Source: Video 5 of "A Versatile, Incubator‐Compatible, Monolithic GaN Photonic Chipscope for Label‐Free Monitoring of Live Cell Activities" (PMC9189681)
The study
The authors build a small gallium nitride chip that senses refractive index as a photocurrent, combine it with a miniature DIC microscope inside a cell incubator, and test it on several kinds of live cell activity.

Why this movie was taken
It belongs to the cell differentiation test. Human monocytic THP-1 cells, first made into M0 macrophages with PMA, are treated with LPS (100 ng/mL) and interferon-gamma (20 ng/mL) to induce the M1 state. Single grey-scale panel of label-free DIC (green 520 nm light, 40x objective, 0.6 NA); no fluorescent marker. Printed labels give time ranges, from "0-2 hour" to "16-20 hour". The frame interval is not stated and no scale bar is visible in the frames supplied.

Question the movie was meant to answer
Does the appearance of the cells change during the treatment, and if so, how and when?

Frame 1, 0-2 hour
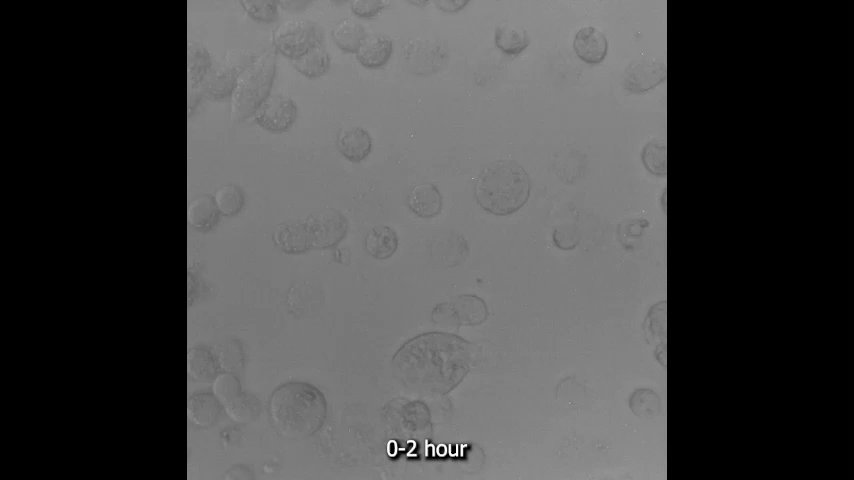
These are human THP-1 cells, a monocytic leukaemia line that normally grows as round, floating cells. PMA mimics diacylglycerol and activates protein kinase C; in other work it arrests the cell cycle and makes THP-1 cells adherent, within hours or only after two days depending on the line (PMC7347797), while lysosomes expand mainly after a rest without PMA (PMC2800192). The next step, listed by the paper as the subject of this movie, adds LPS, sensed by TLR4 and relayed to NF-κB, and interferon-gamma, which acts through JAK-STAT1; together they switch on inflammatory M1 genes. Shape can respond early too: mouse macrophages given LPS spread within about two hours (PMC13492044). DIC shows only refractive-index gradients, so the movie can report shape, spreading and granularity but not M1 identity.

In these first two hours the population is mixed and mostly unspread. Most cells are still round with smooth outlines, alone or in small clusters, and several lie out of focus, so they probably sit at different heights rather than flat on the surface. A few are much larger and contain coarse granules or vacuole-like structures, and one in the upper-left cluster is elongated, perhaps already adherent. That fits incompletely spread, unevenly primed M0 cells early in M1 stimulation, and resembles the mostly round population with a few large granular cells that ends the paper's PMA movie.

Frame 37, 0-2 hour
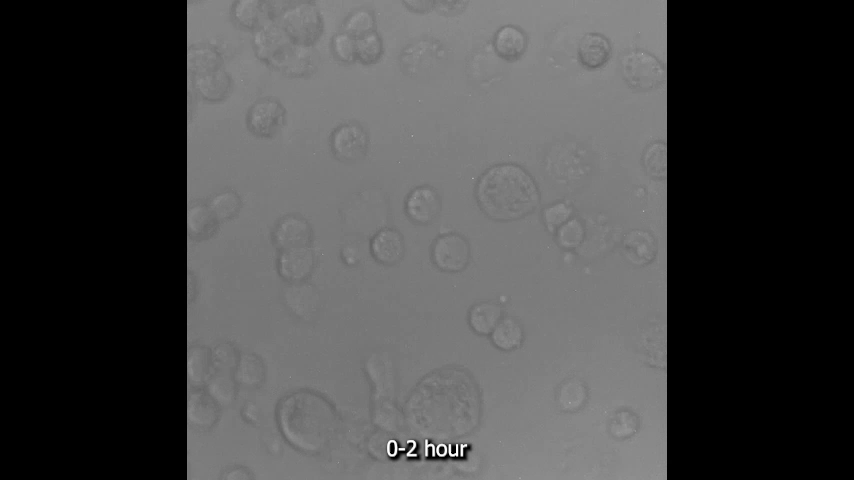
A few cells now test their surroundings with protrusions, while most stay round, so what appears first is motility rather than lasting spreading. Beside the large round cell, a small cell in a pair stretches a tapered process until it reaches that neighbour, then shortens again into a compact body. Next to the big granular cell, another sends out a long process with a widened tip, which is shorter and thicker by the end. Such cycles probably reflect actin polymerisation pushing the membrane out and myosin II pulling it back where integrin adhesions fail to hold.

The granular cell itself shifts away from the small pair above it and turns from a tapered oval to a rounder shape. The elongated upper-left cell is no longer distinguishable among its rounded, clustered neighbours, so its earlier shape was not stable spreading. Darker rims on many cells partly reflect a focus change. Without an untreated control, these movements cannot be credited to the stimulus.

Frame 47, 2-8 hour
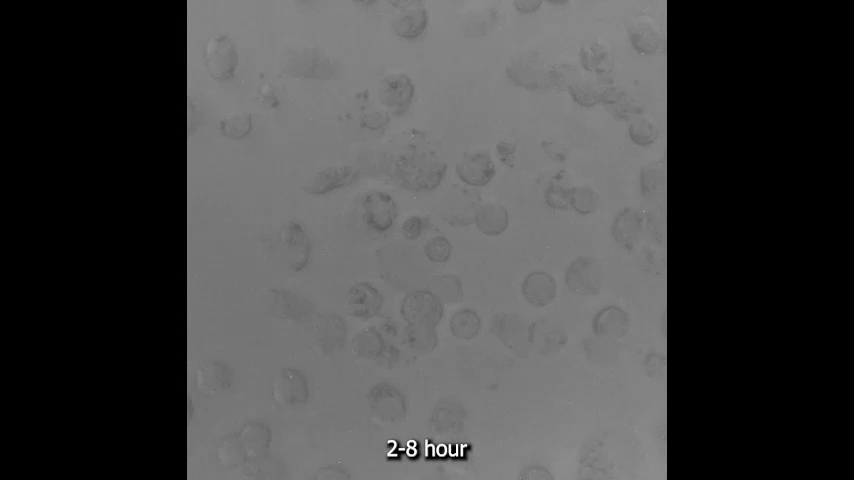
Up to the end of the 0-2 hour segment, the cells keep remodelling reversibly. The large granular cell, which had rounded up, draws out a blunt point on one side again. In the upper-left cluster, one cell lengthens against a round neighbour and another roughens its edge, probably by actin-driven ruffling. Isolated cells stay round, so lasting spreading has not taken hold.

By the 2-8 hour segment the population looks more varied. Many cells are still round, but one is spindle-shaped, a broad central cell has an irregular granular margin, and several contain coarse dark granules. Some cells may therefore be adhering and expanding their vesicle or lysosome content. Small granular fragments beside cells could equally be debris from dying ones. None of the earlier cells can be matched across this jump, so a different patch of cells or focal plane could account for much of the difference; this is a population comparison, not observed conversion to M1.

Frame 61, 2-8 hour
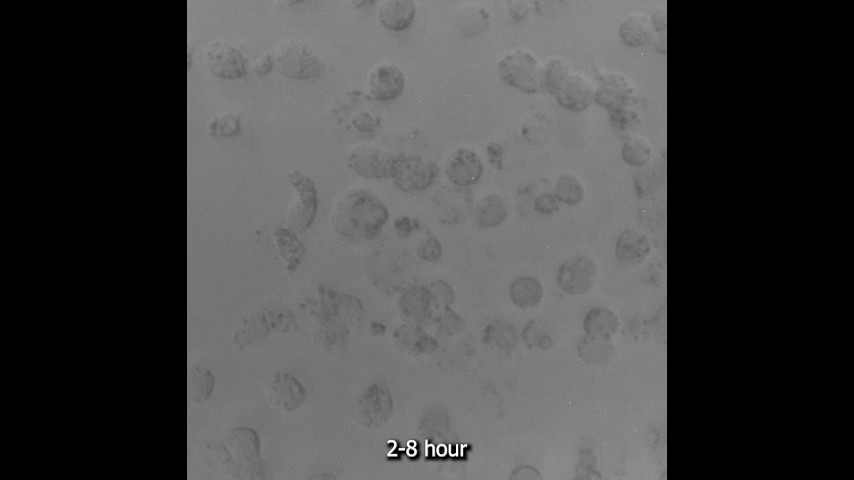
The cells are now remodelling individually rather than converting together. The spindle-shaped cell swings upright and curves until it meets the granular cell below, so it can repolarise, probably by moving actin growth and adhesion to a new end. The neighbouring cell with a dark granular rim gains a broad, pale margin around its granules late in the interval, suggesting a thin lamella and real spreading. A round cell further right draws out a tapered process and then recoils, the reversible probing seen earlier, while others simply stay round.

Lower down, a round cell with coarse inclusions quickly loses its clear outline, and its granules remain as a loose, shifting cluster. It may be flattening or breaking up; apoptosis is plausible but not shown. A small round cell nearby comes to abut the central cluster.

Granules sharpen in many cells almost simultaneously late on, which points to a focus shift, so this is weak evidence for vesicle or lysosome expansion.

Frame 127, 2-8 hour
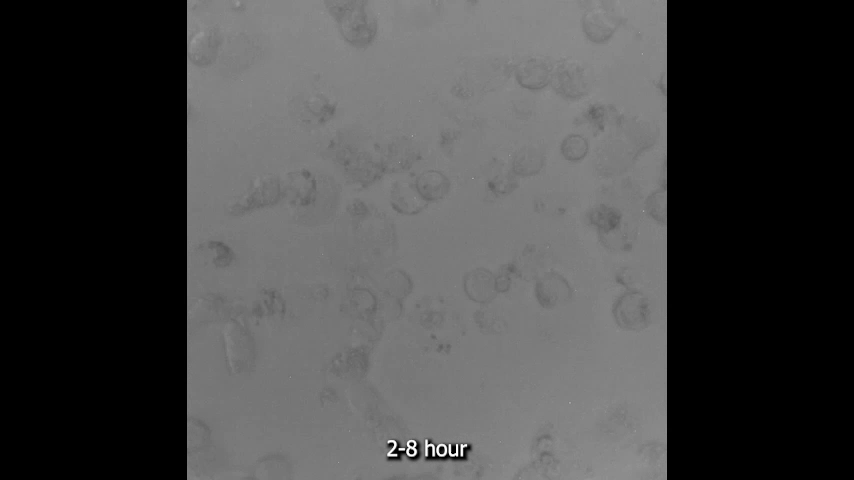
More cells are now lengthening and flattening, though still one at a time. The spindle-shaped cell bunches up against its granular partner, stretches out, separates as a curved spindle, and ends reaching toward the large cell with the granular rim. Repeated repolarisation like this suggests crawling, with adhesions made and released. That large cell keeps a pale margin, which modestly supports the lamella suggested earlier.

At the end of the upper-right chain, a round cell becomes angular and then thins to a faint granular patch as the chain breaks up; spreading would explain this, though defocus or death could look similar. Low in the field, a round cell becomes a long oval, and a faint one draws out into a pale band. Many others stay round.

Most cells also shift the same way, so flow or stage drift, not migration, explains much of their displacement. Granules fade and sharpen repeatedly with focus, so their loss here does not show lysosome depletion, and M1 identity remains untested.

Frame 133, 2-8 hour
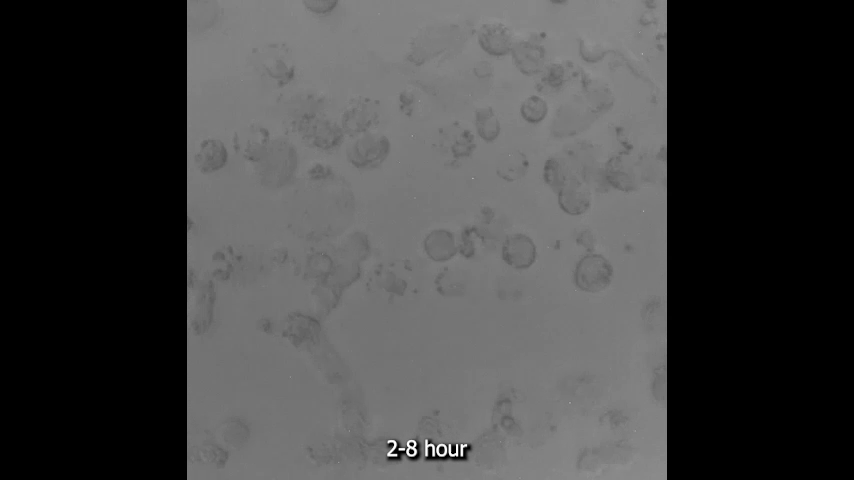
Elongation is still reversible: the spindle-shaped cell that had reached toward its granular neighbour shortens, thickens and ends as a compact, round granular cell. It begins retracting before the strong focus change, so this looks like real shape loss, probably adhesion release with myosin II contraction. By contrast, the pale band low in the field persists and lengthens, so at least one thin extension lasts longer.

On the right, a dark granular cell lying over a round neighbour slides to its side and tapers, then rounds and narrows while the neighbour regains a clear outline. Near the upper-right edge, a small cell comes into view with a long, wavy process, perhaps a retraction fibre or exploratory extension. The central overlapping pair merges in outline, but the two cells reappear separately before compacting again, so overlap explains this better than engulfment.

Many isolated cells remain round. Their sharper rims and granules follow refocusing, so they do not show activation.

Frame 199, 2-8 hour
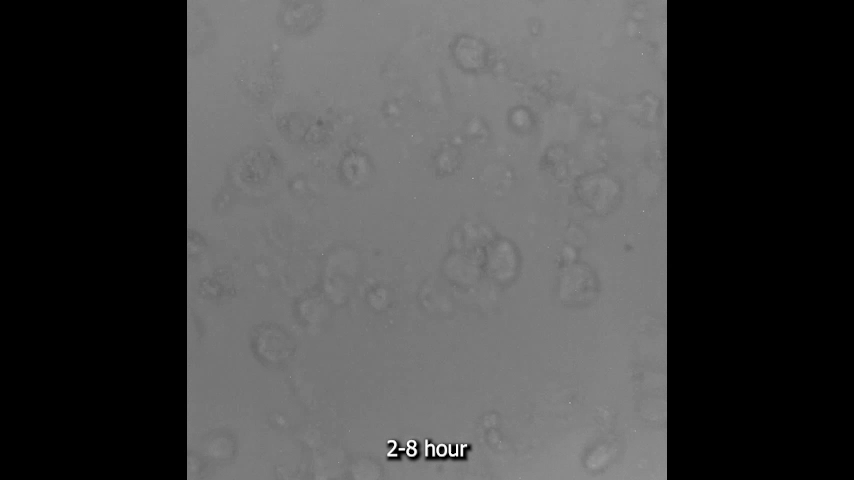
Rounding and contact now look more common than spreading, although one cell keeps alternating between the two. Near the upper-right edge, the small cell draws in its wavy process over about fifteen frames and becomes a compact dark-edged body, consistent with actin-myosin retraction. What appears to be the same cell then stretches, rounds and stretches again, and near the end it is a pale band tapering toward the edge, so neither form is stable. The pale band low in the field thins to a faint strand and then almost vanishes, while the granular cell at its upper end becomes round and smoothly outlined. That weakens my earlier suggestion of a lasting extension, though defocus also helps hide the band.

The central granular cell shifts over its round neighbours, and the group ends as a tight, lobed cluster. Adhesion between cells is plausible, but overlap at different heights could look the same. Late on, the large round cell at lower right turns angular, tapering toward a small neighbour, so probing continues.

Pale centres and broad dark rims appear in nearly all cells together, indicating a focus change rather than nuclear or granule remodelling. No population-wide switch to a spread form is visible.

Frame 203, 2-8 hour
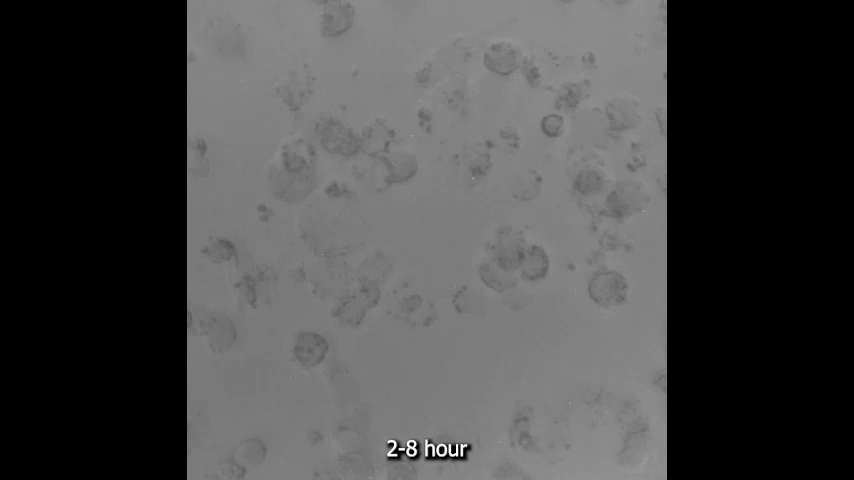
Individual cells go on retracting and extending, while refocusing onto a different plane reveals flat cells that were hidden before. The large lower-right cell, recently angular, rounds up before the focus changes, so its probing toward the small neighbour was withdrawn, probably by actin-myosin contraction. A small cell near the right edge likewise becomes briefly pointed, then compact.

After refocusing, several cells show broad, pale bodies with dark granules gathered centrally or along the margin, including a very wide, faint one left of centre. The pale band low in the field also reappears beside its round granular cell as soon as the plane changes. It had been out of focus, not retracted, so that thin extension does last. These are probably adherent cells with thin lamellae and clustered vesicles or lysosomes, although dying cells could look similar. My earlier statement that rounding outweighed spreading was therefore too strong. Left of centre, a rounded cell broadens into a smooth oval while focus holds nearly steady, suggesting some real flattening or turning.

The abrupt granularity and shared displacement reflect refocusing and drift, not sudden M1 activation.

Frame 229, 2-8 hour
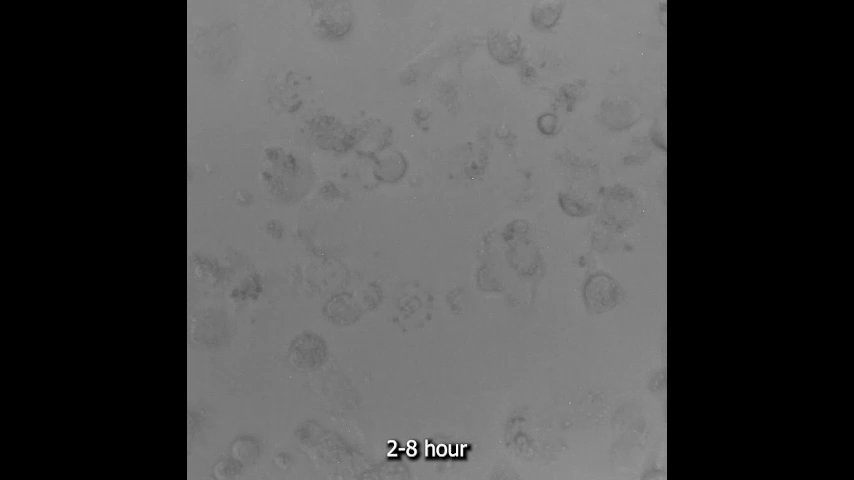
Flat and compact cells now remodel side by side, and some of the flat forms persist. Near the top, a faint cell draws out into a long, thin band toward a round neighbour, probably by actin-driven extension of a thin, adherent body. The cell with a central body ringed by granules keeps that layout, supporting the earlier view that some cells are truly spread.

On the right, a compact granular cell lengthens, becomes compact again, then slides down the edge of a broad pale region and flattens into a crescent. It could be crawling over a flat neighbour, or its granules could be moving within one wide cell; DIC cannot separate these. In the central cluster, a small granular lobe emerges above a smooth oval body, whose lower end finally tapers. Overlapping cells rearranging explain this better than division.

Several isolated cells stay round. General loss of contrast suggests defocus, not granule loss, so a coordinated M1 change remains unseen.

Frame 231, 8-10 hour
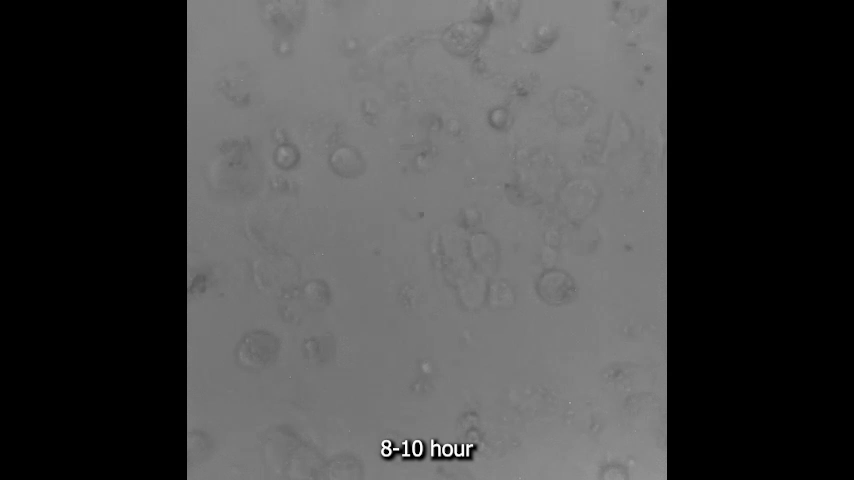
Several cells hold their flat or extended forms into the 8-10 hour segment while neighbours compact. Enough recognisable cells carry over, despite a shared sideways drift, to make this a cell-by-cell comparison. The long band near the top persists and now appears continuous with the round cell, so it may be that cell's own adherent extension, not a separate cell as I suggested.

In the central cluster, the main body is first nearly round, then stretches into a long oval, while a pale lobe and a small granular cell sit at its lower end. Sliding or elongation of overlapping cells is more likely than division. The ring of granules is gone from its place; a compact cell now lies nearby, but the two cannot be linked securely.

On the right, the crescent loosens into granules along a broad pale area, favouring spreading or redistribution within one flat cell, though defocus also softens it. Nearby, a dark cell touches a pale neighbour only briefly. Shape changes remain individual, without a coordinated M1 switch.

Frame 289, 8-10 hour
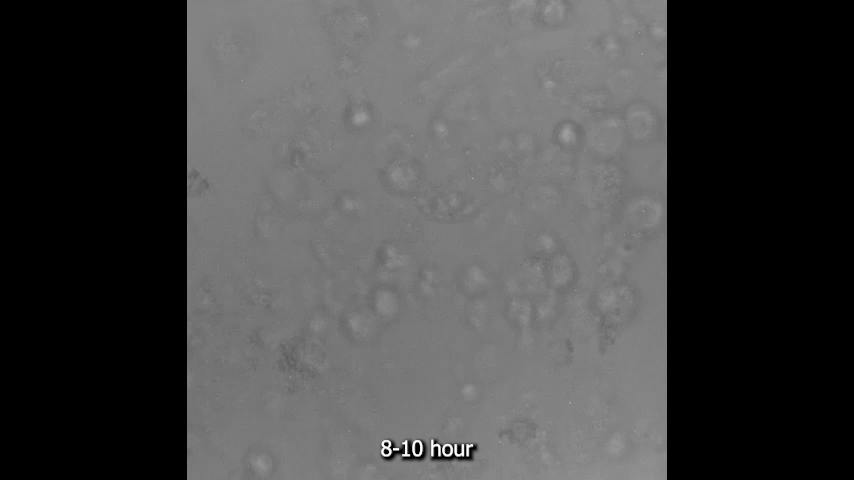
Two kinds of cell now share the field: attached ones that hardly move, and dark granular bodies that travel past them. Early in this interval a procession of such bodies crosses in one direction. Two small ones cover more than half the field in ten frames, about two-thirds of a round cell's diameter per frame, keeping their spacing and speeding up and slowing down together. Independent crawling would not be so synchronous, so fluid flow is probably carrying loosely held or floating cells, some perhaps dying, over the attached layer.

Some catch on the way. One granular body lies curved against the touching round pair, leaves it, moves quickly to the round cell left of centre and stays there, first a crescent, then a compact mass, then a wide, thin oval. Its holding and reshaping suggest a live cell regaining grip, though a fragmenting one could look similar. The round pair keeps its contact, and the small dark-rimmed cell on the right stays round.

At lower left, a dark body skirts a round cell, which later fades, and another granular body ends over it; crossing fits best, with flattening or death possible. The central cluster reshuffles from a compact mass to distinct round lobes before blurring, which needs only overlap, not division.

The thin band near the top drifts with the field while the round cells move away, weakening my claim that it was an extension of the round cell. M1 identity is untested.

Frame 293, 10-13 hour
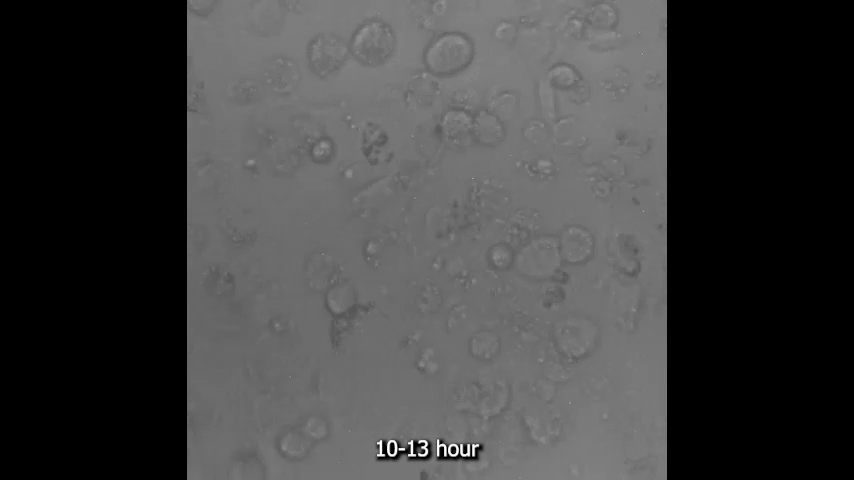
Granular cells keep changing place among round neighbours that barely change, so at 10-13 hours the population is still divided rather than converted. The clearest active change lies left of centre: a granular cell stretched flat beside a pale round cell swings beneath it and becomes angular, with one arm reaching sideways and another downward, while the round cell keeps its shape. That fits actin-driven repolarisation with adhesion turnover. Above it, a curved granular cell moves well beyond the small shared drift and breaks into separate dark clumps. Other dark bodies shift in much the same direction in these frames, so carriage by flow explains its displacement better than crawling, and the clumping could mean fragmentation of a dying cell.

The large round cells near the top and the central round pair stay smooth and in place relative to each other, as attached cells would.

I cannot match cells securely to the 8-10 hour segment. The field and focus both changed, so the crisper rims, granules and broad pale cells are mainly newly visible, not evidence of M1 maturation.

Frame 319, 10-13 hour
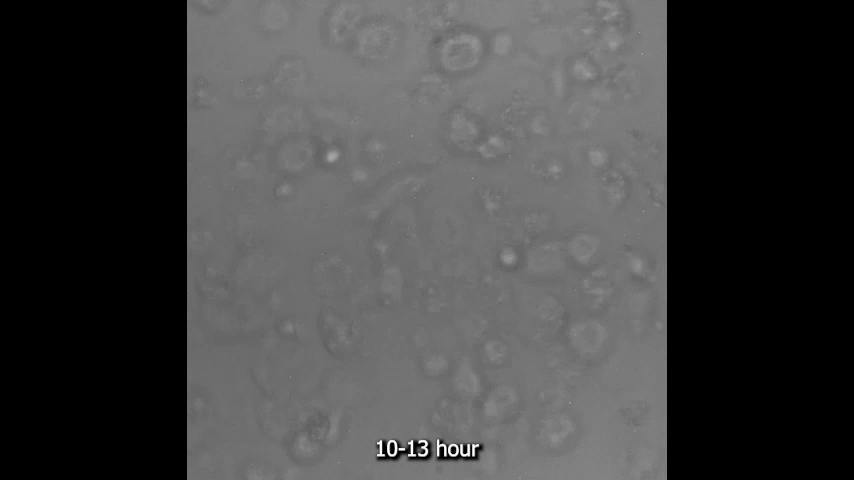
The rounded cells are remodelling too, so the contrast between changing granular cells and static round ones was too sharp. The large round cell near the top becomes angular, pointing toward its small neighbour, then rounds again: another withdrawn probe, probably driven by actin and then myosin II. In the touching pair below it, the right-hand cell sends out a tapered process, compacts, then elongates downward and ends as an irregular lobe beneath its rounded partner.

The clumped granular cell left of this pair travels as a unit to the two large round cells and passes out over them. A small dark body to its right covers almost the same distance in the same direction over five frames while round cells stay put, so both are probably carried by flow. A slower granular mass rises over the touching pair, spreads between them, then slips under the edge of the large top cell, where dark spots then appear inside its outline; overlap at another height explains this as readily as uptake. The angular granular cell lower left withdraws its arms and ends as a faint, broad oval, perhaps respreading. At bottom left, a dark granular cell arrives over a round pair; contact is clear, phagocytosis is not.

Bright centres and fading granules across the field reflect defocus, so lysosome loss or coordinated M1 change cannot be inferred.

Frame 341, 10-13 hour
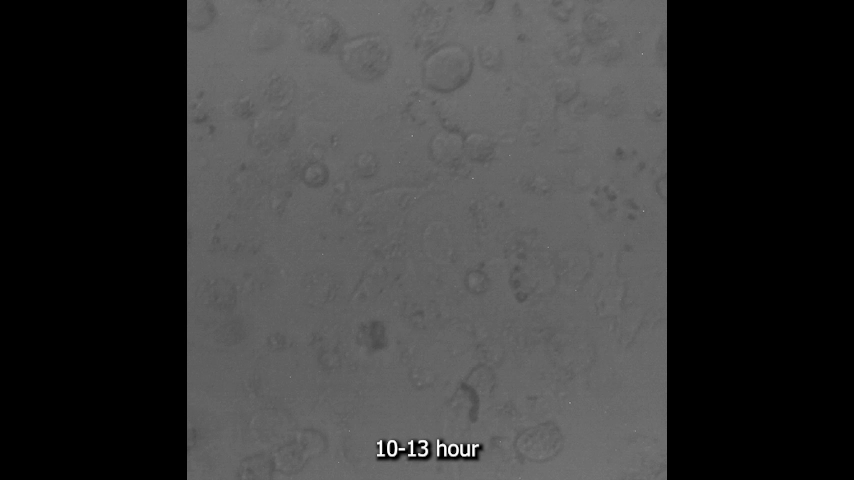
Compact granular cells still crawl among rounder neighbours. The dark cell lying over the lower-left round pair moves off upward and to the right, against the slight shared drift, while the pair stays behind. Active migration is likely, and its departure suggests the earlier contact was a passing crossing rather than engulfment.

In the touching pair below the large top cell, the irregular right-hand cell pulls its lobe in and rounds up beside its partner, another reversible extension consistent with myosin-driven retraction. Low in the centre, a dark body against a round cell narrows to a crescent and then a thick curved band, perhaps one cell elongating or turning edge-on.

A beaded arc of granules appears late above the pair, and others border the pale cells on the right; these could be flat cells with marginal vesicles, or fragments of dying cells. Because granules turn from bright to dark almost field-wide, refocusing explains much of their prominence. The large top cell stays smooth, so no coordinated M1 switch is visible.

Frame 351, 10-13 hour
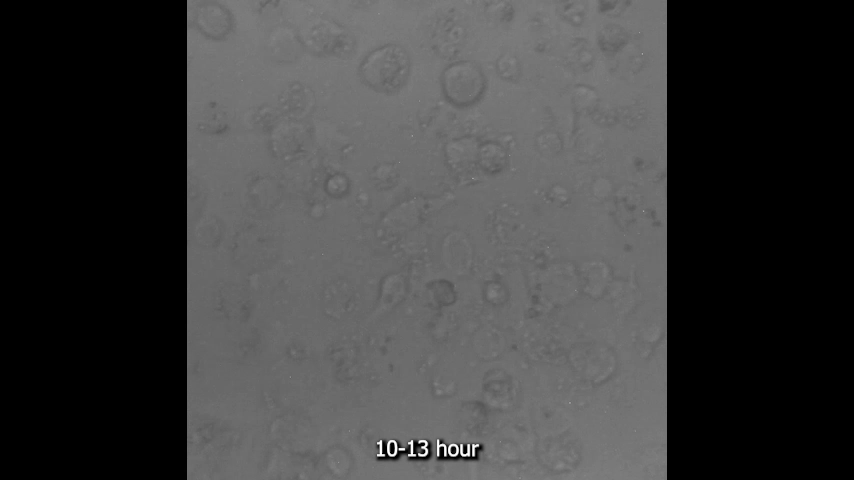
A compact granular cell keeps migrating in one direction while its neighbours cycle through shapes. The dark cell that left the lower-left round pair continues up and to the right, against the shared drift, and changes from a ragged patch to a smoother rounded body between a spindle-shaped cell and a round one. Such persistence favours actin-driven crawling over passive drift or disintegration.

Low in the centre, the curved band opens into a round granular body, then thins and ends as a faint patch, supporting one cell turning or reshaping. Its oval neighbour gains dark internal arcs, but overlap explains this as well as uptake.

In the touching pair, the left-hand outline briefly becomes angular with a downward process, then rounds up; the beaded arc above disappears, perhaps a cell crossing it. Granules skirt a pale cell's margin and return.

The broad, tailed cell above the spindle is probably adherent, but refocusing helps reveal it. The large top cell remains round, so there is still no coordinated conversion.

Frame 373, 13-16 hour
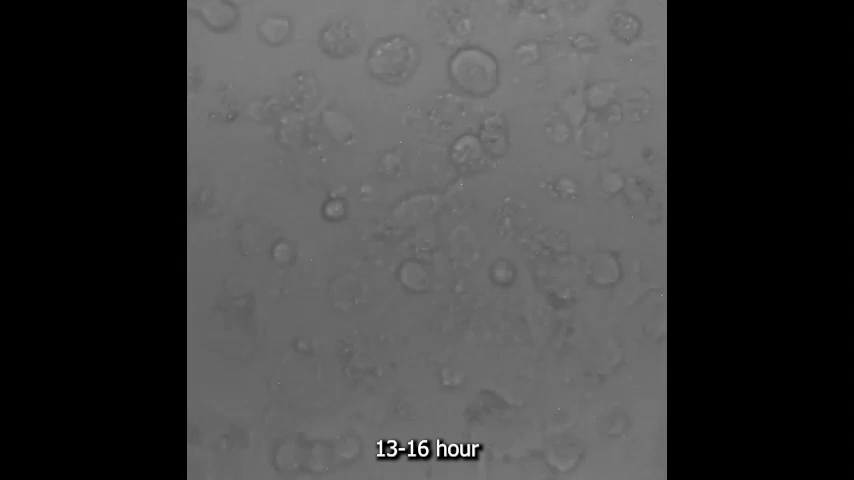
The same cells can be followed into the 13-16 hour segment, and they are still diverging in behaviour rather than converting together. The spindle-shaped cell quickly pulls in its ends and stays round, probably through adhesion release and myosin II contraction. Its dark, compact neighbour keeps moving up and to the right until it reaches the small round cell, overlaps its edge for several frames, then separates from it and continues away, leaving the round cell unchanged. That was a passing contact and not uptake, and its continued course supports crawling; after the last refocusing it can no longer be told apart.

Near the top, a granular cell rounds, stretches briefly toward the large granular cell, then compacts again. In the touching pair, the right-hand cell ends elongated above its partner; a transient line across it may be a membrane fold and does not establish division.

The broad, tailed cell and a thin triangular cell at upper right keep their forms, strengthening the case for stable adhesion in some cells. Granules darken field-wide, then fade as focus returns, so they do not indicate M1 activation.

